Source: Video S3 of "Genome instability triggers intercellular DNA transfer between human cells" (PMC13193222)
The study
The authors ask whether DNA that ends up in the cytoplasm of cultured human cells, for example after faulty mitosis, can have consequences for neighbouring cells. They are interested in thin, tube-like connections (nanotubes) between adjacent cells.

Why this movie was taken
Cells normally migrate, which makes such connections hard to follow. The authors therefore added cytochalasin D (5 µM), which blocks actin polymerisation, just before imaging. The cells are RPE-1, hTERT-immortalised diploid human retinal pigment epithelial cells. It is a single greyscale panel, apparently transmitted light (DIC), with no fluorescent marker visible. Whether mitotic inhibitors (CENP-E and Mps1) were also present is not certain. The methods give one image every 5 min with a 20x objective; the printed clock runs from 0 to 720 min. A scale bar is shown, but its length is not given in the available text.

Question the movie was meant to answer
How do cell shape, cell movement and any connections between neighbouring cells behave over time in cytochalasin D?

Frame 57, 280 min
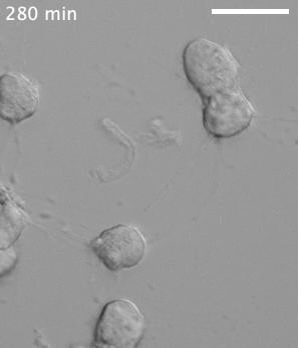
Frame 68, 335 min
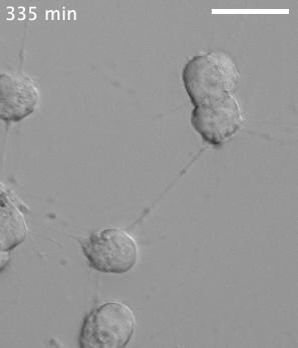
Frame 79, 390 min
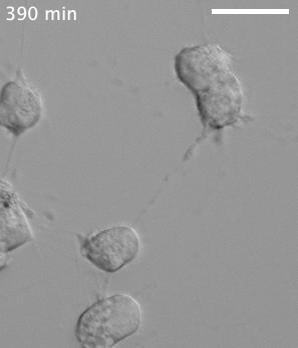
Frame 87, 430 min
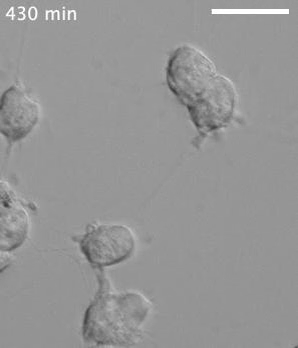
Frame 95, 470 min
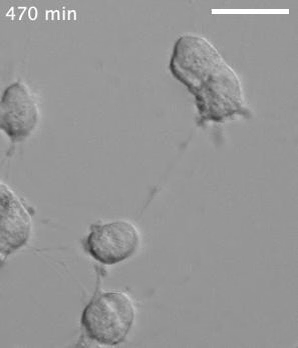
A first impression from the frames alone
A swelling leaves one cell, crosses the bridge and shrinks into its neighbour. Seen: a bulge rises on the middle cell where the thread inserts (frame 62), separates as a swelling on a straight strand (frames 66-70), moves in stops and starts, is an elongated swelling near the pair at frame 79 and a basal stub by frame 83. The stub is smaller by frame 95. Inference: this is the movie's best candidate for bulk material passing between neighbours, which is the kind of event the study cares about, and it happens with actin assembly inhibited. Only arrival and loss of shape are visible. Entry into the pair, and any content, are not.

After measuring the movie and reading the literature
A lump crosses a thread between two cells
In human cells treated with a drug that blocks actin assembly, one lump formed on a cell, moved along a thin thread to the neighbouring pair in about 90 minutes and shrank there; the authors themselves marked this event in a supplementary figure.

First, what is missing. Whether anything entered the pair, what the lump contained and what drove it cannot be tested here: the movie has one unlabelled channel, with no donor label, DNA dye or microtubule drug.

What is seen is 1 complete crossing on 1 thread. A lump rises from the middle cell at frames 62-63, is drawn out along the thread, separates by 66-68, travels as a spindle and reaches the pair at 79-83. The straightened kymograph shows one unbroken track, 87 px in 90 min with pauses and a 14 px step. The first reader's description is right. Debris, drift and repeated frames do not explain it.

On arrival there is an angular stub, smaller by 88-92. That is compatible with uptake, but several measurements do not help: the middle cell shows no loss of area, the pair's area changes as much at other times, and integrated contrast has no trend. These measures are too coarse for so small an object. The pair's base also makes other spikes and regrows a stub later.

A second swelling on the same thread runs fast, stalls and steps back; its origin at the middle cell is inferred across one jump, and I saw no clear arrival. Video S2 is the same field, so not an independent repeat. By eye, 3 of 10 other threads there carry clearly moving tracks, 2 none, 5 are ambiguous. Video S4, same drug plus mitotic inhibitors, has 1 swelling of similar look with DNA dye in part of it. A dilation around cargo or cytoplasm is therefore the best reading, about 70%. Movement on microtubules is plausible because the authors stain tubulin in most threads after the drug, but untested here. A passive pearl is the main rival.

The source paper already has the finding. Figure S1A prints this field with arrowheads on this swelling at 320-395 min, and the text calls it traffic of bulky cargo. If the bar is 25 um, an inference, the speed is about 0.31 um/min, near the paper's 0.39 for DNA. Supplements 3 and 4 were not opened. The nearest other paper I opened reports stop-and-go, two-way mitochondrial movement in nanotubes.

What I did not find there is the second swelling's back-steps and the near disappearance of the thread at 33-55. Real, correctly described, already published: low interest.

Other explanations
1) A pearl of surplus membrane and cytosol moved by a tension or pressure difference, no specific cargo: about 22%. For: shape shifts between compact and spindle, cells are rounded. Against, weakly: pauses and steps, and back-steps of the second swelling; 5-min sampling cannot separate these from tension changes. 2) Vesicle or debris sliding on the outside: about 5%. Against: it grows out of the cell body and stays in line with the thread. 3) Drift, focus or floating debris: under 3%; the middle cell hardly moves and an empty line has no moving track. Two questions left open by any of these: the stub at 83-95 may partly be the pair's own protrusion, since its base grows other spikes and a stub regrows at 104-122, although the first stub is continuous with the arriving swelling; and the thread may end on or under the pair without joining it.

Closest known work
PMC13193222 (source, opened): the same event in the same field, read as bulky cargo on a nanotube; nothing of the main finding is left as new. PMC11011538 (opened at passages): mitochondria move stop-and-go and both ways in B-lymphoma nanotubes at about 28 nm/s, slowed by nocodazole, kinesin or myosin VI inhibition; similar style of motion, but different cargo and cell, about 90 times faster than here if the bar is 25 um, and I saw no DIC swelling in those passages. PMC7226329 (review, opened at passages): microtubules in some nanotubes and mitochondria moving along them. PMC3302868, PMC11426248 (ARPE19 cells) and PMC11706780 (axon pearling): abstracts only. Left over: the second swelling's back-steps and the thread's fading, details of one thread.

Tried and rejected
A fixed-line kymograph lost the swelling near the pair because the pair moves; a line fitted per frame solved that. Integrated DIC contrast as a volume measure: too noisy. Cell area before and after: no donor loss, but the mask cannot resolve an object this small. Thread fitting is unreliable at 33-54 and after 92, so later frames use a hand-set line. Wide-field kymographs use hand-picked fixed lines, so 5 of 10 are ambiguous.

